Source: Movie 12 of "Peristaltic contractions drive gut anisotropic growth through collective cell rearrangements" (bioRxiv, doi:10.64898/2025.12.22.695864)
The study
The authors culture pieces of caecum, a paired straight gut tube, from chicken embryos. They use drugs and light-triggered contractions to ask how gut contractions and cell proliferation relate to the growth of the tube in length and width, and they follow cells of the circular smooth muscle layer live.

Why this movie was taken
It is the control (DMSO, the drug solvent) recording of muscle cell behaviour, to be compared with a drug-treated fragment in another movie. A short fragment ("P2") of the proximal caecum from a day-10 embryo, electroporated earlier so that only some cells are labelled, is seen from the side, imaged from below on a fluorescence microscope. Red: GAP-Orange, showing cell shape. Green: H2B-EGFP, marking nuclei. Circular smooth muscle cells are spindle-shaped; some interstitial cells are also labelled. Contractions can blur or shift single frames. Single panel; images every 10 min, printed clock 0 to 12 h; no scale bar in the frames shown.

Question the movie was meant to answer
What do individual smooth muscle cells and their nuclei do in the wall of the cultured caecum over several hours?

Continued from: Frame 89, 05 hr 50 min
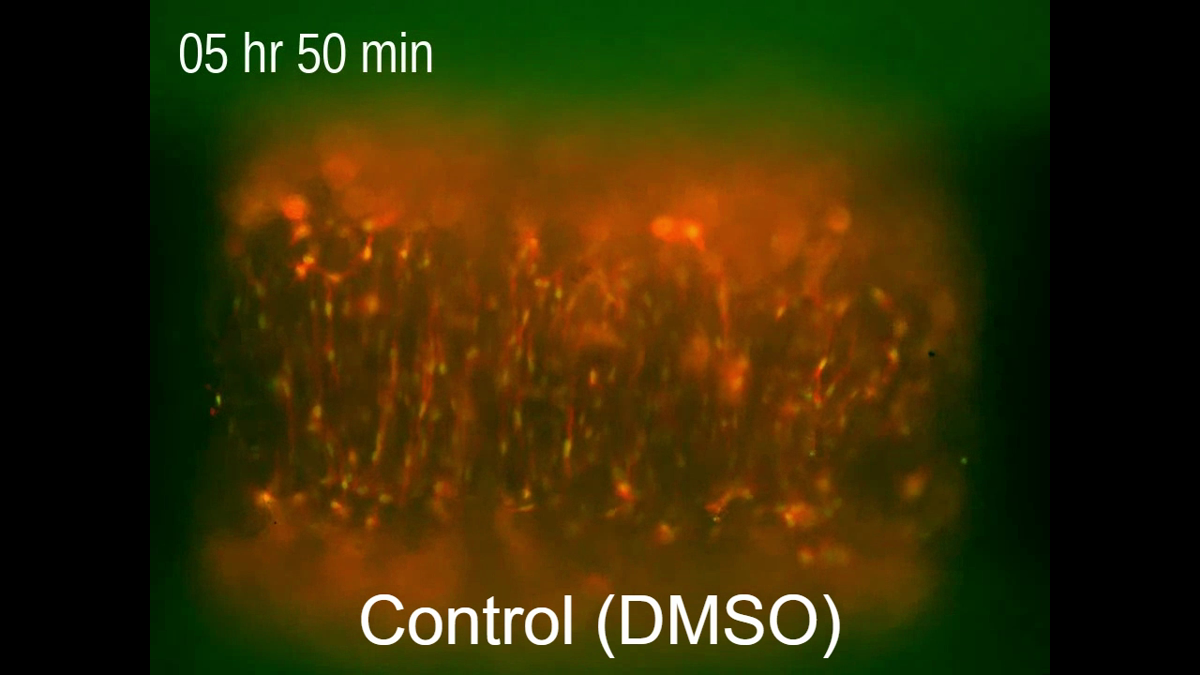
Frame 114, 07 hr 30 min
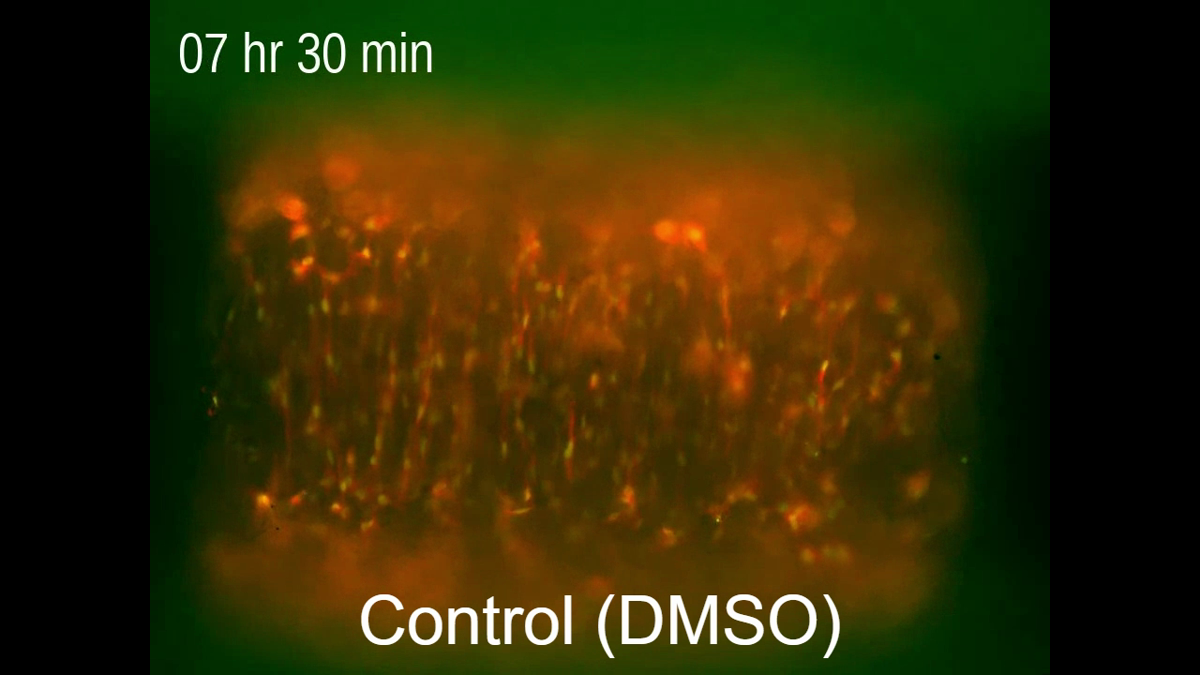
The circular muscle layer is slowly lengthening along the tube while some of its nuclei slide around the girth. Over these 100 minutes labelled cells spread along the axis by about 0.7 percent, in small steps rather than one jump, a spread that uniform drift would not give. Because it accumulates across many images, a single contraction is unlikely; growth, loss of tone or flattening of the explant remain possible.

Within the wall, two elongated H2B-EGFP nuclei near mid-fragment that lay about three nuclear lengths apart around the circumference are now about two apart, while their spacing along the tube hardly changes. The nucleus of the bent spindle toward the far end approaches a neighbour's level in the same way, and its GAP-Orange process stays clear, so this cell remains in view. The tandem nuclei seen earlier instead keep separating. Cells or nuclei therefore slide past one another around the girth in both senses, which could change who lies beside whom. Nuclei moving inside stationary cells would look similar.

The isolated mid-fragment spindle barely shifts and keeps its single nucleus, and no followed nucleus clearly divides.

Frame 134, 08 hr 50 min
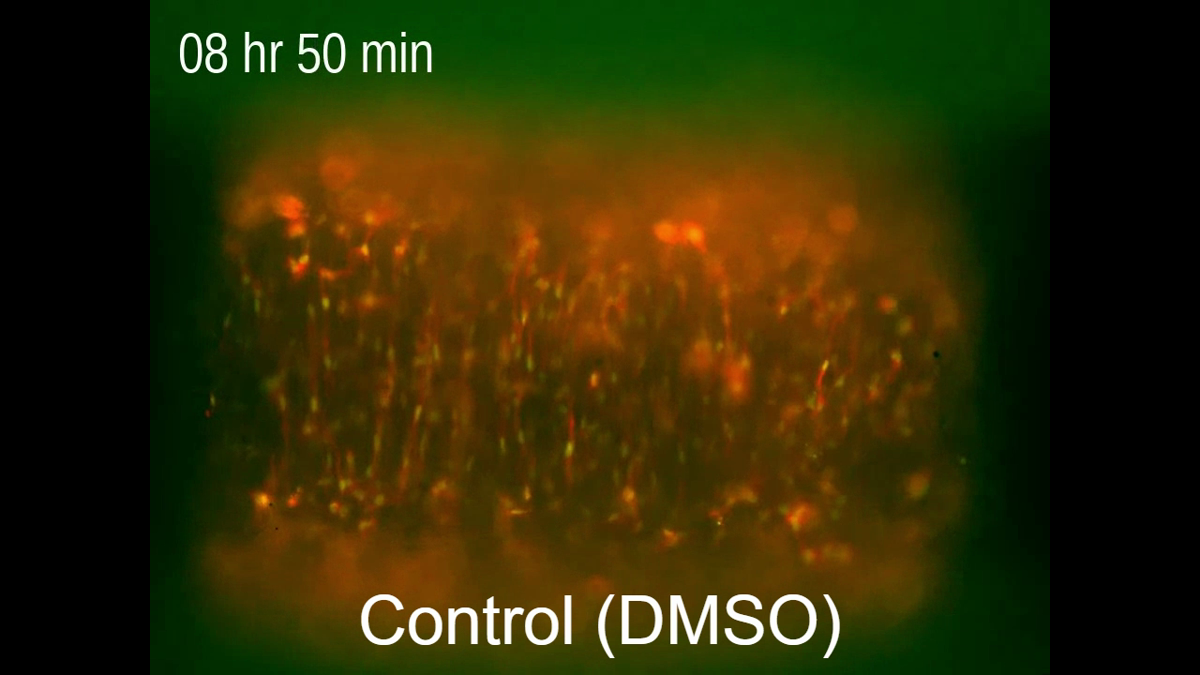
The circular muscle contracts and two of its nuclei come nearly alongside each other. At 08:20 the tube is about 1 percent longer and 0.9 percent narrower, in both the GAP-Orange and the H2B-EGFP signal, and by 08:30 it has recovered. Longer and thinner at once is what shortening around the girth should produce, so this is probably a contraction caught near its peak.

Between such events the slow lengthening continues, by about 0.4 percent over these 80 minutes. The two elongated nuclei that were approaching near mid-fragment go from about two nuclear lengths apart around the circumference to less than one, while remaining about two nuclear widths or more apart along the tube. Cells that were staggered around the girth are thus becoming side by side along the axis, as sliding intercalation would do, although nuclear movement within the cells could contribute.

At one flank, the link joining one branched cell, probably interstitial, to the compact pair beside it opens into a gap from about 08:10, while the process toward its other neighbour stays continuous. Retraction or tilt could explain this. The isolated mid-fragment spindle keeps a single elongated nucleus, whose H2B-EGFP signal is about a third brighter by 08:50, through better focus or early condensation.

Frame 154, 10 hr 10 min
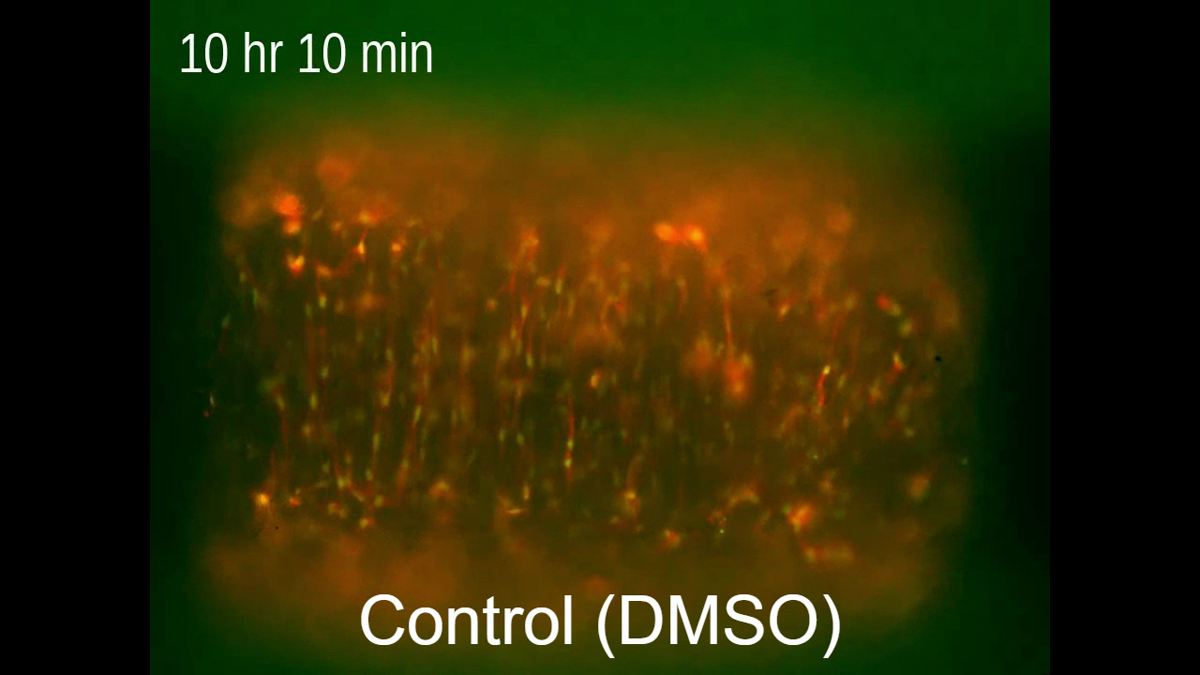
Two cells in the circular muscle divide, both around the circumference. In a weakly labelled nucleus beside the spindle group, H2B-EGFP shortens by 09:00, forms a compact bar at 09:10 and is two spots about two nuclear lengths apart at 09:20. In the isolated mid-fragment spindle, the elongated nucleus shortens by 09:20 and is a small, bright bar across the cell at 09:30, consistent with a metaphase plate. By 09:40 there are two spots, which move apart along the cell's long axis to about two nuclear lengths by 10:10. In each, chromosome separation falls within about ten minutes.

The mid-fragment cell keeps its long GAP-Orange process throughout, so it probably divides without giving up all its attachments. Its mitotic spindle probably aligned with the cell's long axis, placing the daughter nuclei around the girth. That would favour width unless the daughters or their neighbours later rearrange along the tube; completed cytokinesis is not resolved.

Such rearrangement is possible here, because the two nuclei that were closing in near mid-fragment are now level around the circumference and side by side along the tube. The gap beside the branched flank cell stays open, which favours retraction or a lasting tilt over a brief focus change.

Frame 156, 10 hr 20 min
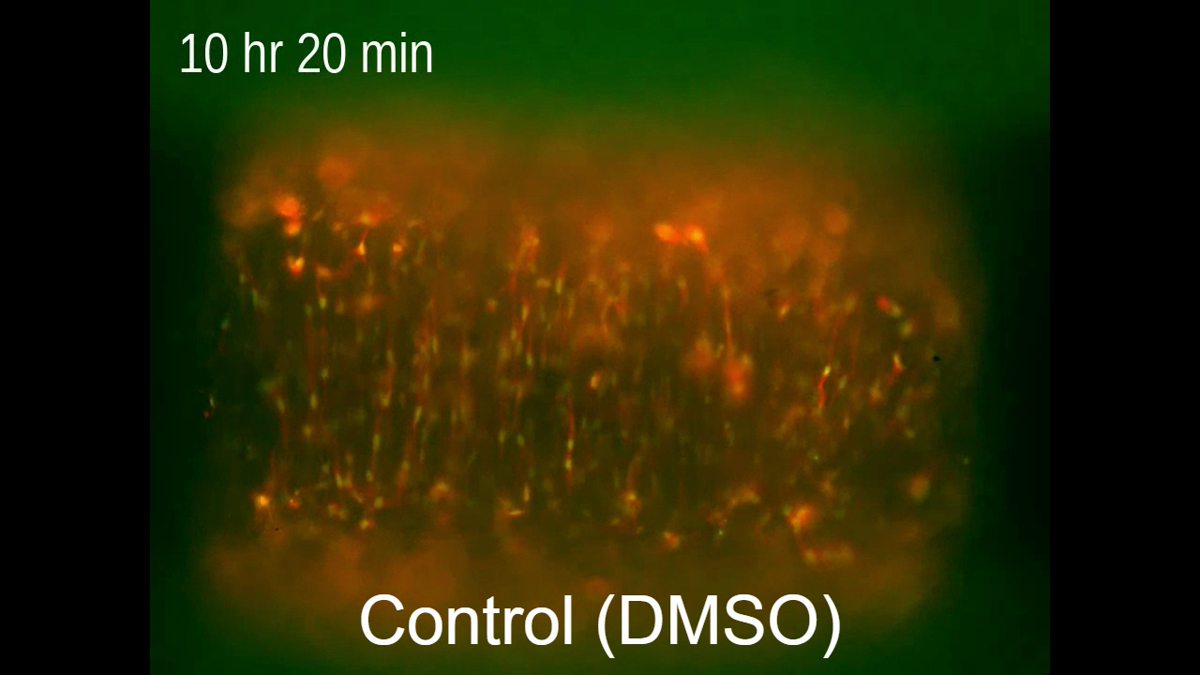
The dividing circular muscle cell has passed its fast phase. Its two daughter H2B-EGFP nuclei stay distinct and in line along the circumference, and their spacing is almost unchanged from ten minutes ago. This persistence supports a real division rather than a nucleus briefly appearing double. The quick separation around 09:40 was probably anaphase, so the pair is now probably in telophase or early interphase.

GAP-Orange still runs between and beyond the nuclei along the same thin line. The daughters have therefore not rounded up or visibly left the parent's track, but an incomplete cleavage and two daughters touching end to end would look alike here. Neither daughter has shifted sideways along the tube, so for now the new nucleus is added in the circumferential direction.

Neighbouring spindles and the linked flank cells hold their positions relative to one another, with only a minute shared shift. The layer thus shows no visible local rearrangement around this division so far.

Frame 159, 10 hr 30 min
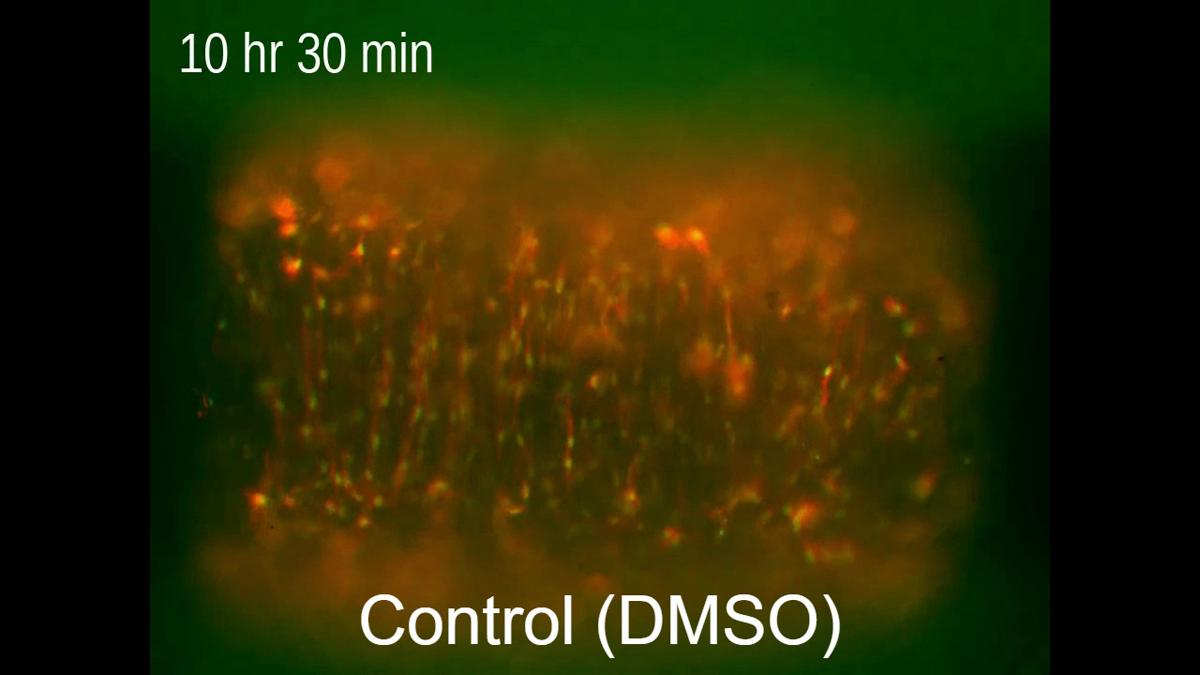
The circular muscle is probably contracting in this frame, about as strongly as at 08:20. Cells near the two ends move outward in opposite directions while those along the two flanks move slightly inward, each by around one percent of the fragment's size. The mid-fragment spindle stays almost still. Uniform drift or magnification cannot make a tube longer and thinner at once, but shortening around the circumference can, because nearly incompressible tissue is pushed out along the axis, as measured directly in older embryonic chick gut (PMC8206791). The strain is larger in the GAP-Orange image, about 1.4 percent along the axis, than in the H2B-EGFP image, about 0.5 percent, so the two signals separate toward the ends. The tissue probably moved between the two exposures, which fits a fast contraction. Later frames must show whether the change reverses.

The cells keep their neighbours through this step, so the strain is shared through a coupled layer. The two daughter nuclei of the recent mid-fragment division remain distinct and aligned. The slow lengthening noted from 07:30 is a different process, since it built up over many images while this change appears in one.

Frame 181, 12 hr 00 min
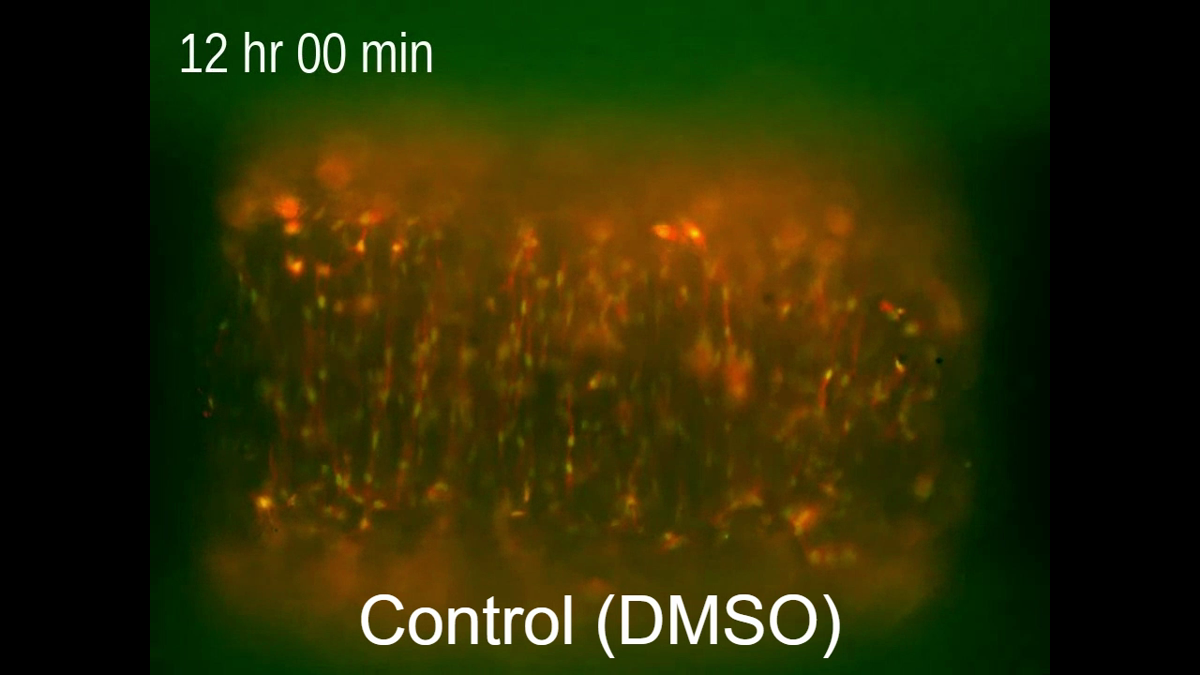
The circular muscle has relaxed, which supports reading the 10:30 change as a contraction. By 10:40 cells near the two ends have moved back inward and those along the flanks outward, and the GAP-Orange and H2B-EGFP signals largely overlap again. The squeeze was therefore reversible and lasted less than 20 minutes at this sampling. A weaker one, about 0.5 percent along the axis, appears at 11:40 and is largely gone by 11:50.

Beneath these squeezes the fragment has changed slowly. In the relaxed state labelled cells are about 2 percent farther apart along the axis than at 04:00 and 1 to 2 percent farther than at the start, with a 3 to 5 percent spread around the girth. Growth and flattening of the explant could both contribute.

The daughter nuclei of the mid-fragment cell stay aligned around the circumference about two and a half hours after separating, and their spacing has grown from about two to two and a half nuclear lengths. Neither has shifted along the tube; cytokinesis remains unresolved. The two nuclei that met side by side stay so. The gap at one side of the branched flank cell remains open, and its other process is faint by 12:00.

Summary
Circular smooth muscle wraps the caecum as a coupled layer of spindle-shaped cells. Over 12 h most labelled spindles kept their circumferential alignment and their order along the tube, but not all kept their neighbours. Nuclei slid slowly past one another around the girth. In at least two pairs, nuclei that began staggered around the circumference ended side by side along the axis, one pair clearly so by 10:10. Others, such as a tandem pair, moved apart.

At least three nuclei divided: at 02:00 to 02:10, 09:10 to 09:20 and 09:30 to 09:40. All three separated around the circumference within about ten minutes. The mid-fragment pair stayed in line to 12:00 while its GAP-Orange process persisted.

The tube was briefly longer and thinner at 08:20 and 10:30, by about one percent, and more weakly at 02:40, 05:30 to 05:40 and 11:40, recovering each time. These were probably contractions. Slowly, the fragment shortened about 1.4 percent by 04:00, then lengthened about 2 percent by 12:00. Flank cells, probably interstitial, drew together or bent into a lasting arch.

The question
Muscle cells stay long and circumferential, contract reversibly, divide around the girth and shift slowly past one another. The divisions alone would favour girth. Sliding that brings staggered cells side by side could convert some of that gain into length, but the opposite movement also occurs here, so this movie alone does not show a net direction. Sparse labels, single-plane focus and 10-min sampling hide other divisions and most contractions. Nuclear movement inside stationary cells could mimic sliding, and cytokinesis is unresolved. In the nifedipine companion movie the same measurement finds no brief squeezes, and that fragment ends about 2.5 percent shorter along its axis. With one fragment each, this is suggestive only.

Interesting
1. The dividing mid-fragment cell kept its long process instead of visibly rounding up fully. Retained attachments could guide the mitotic spindle and hold daughters in line. I am confident of three circumferential separations, and moderately so of the process. Confocal imaging of membrane and tubulin through many divisions would test this.

2. Single squeezes left no neighbour exchange from one image to the next, yet neighbours shifted over hours. Contractions might loosen or bias slow sliding, with each squeeze elastic and the rearrangement accumulating. I am fairly confident of the squeezes and the sliding, unsure of the link. Tracking whole cells for days, with contractions blocked and then restored by light, would test it.

3. One link beside a branched flank cell faded and returned, then opened from about 08:10 and stayed open. It could be a dynamic contact in an interstitial network, but tilt could mimic this and my confidence is low. Repeated z-stacks with markers such as KIT, plus neuronal and glial markers, would show whether processes detach and which cells make them.

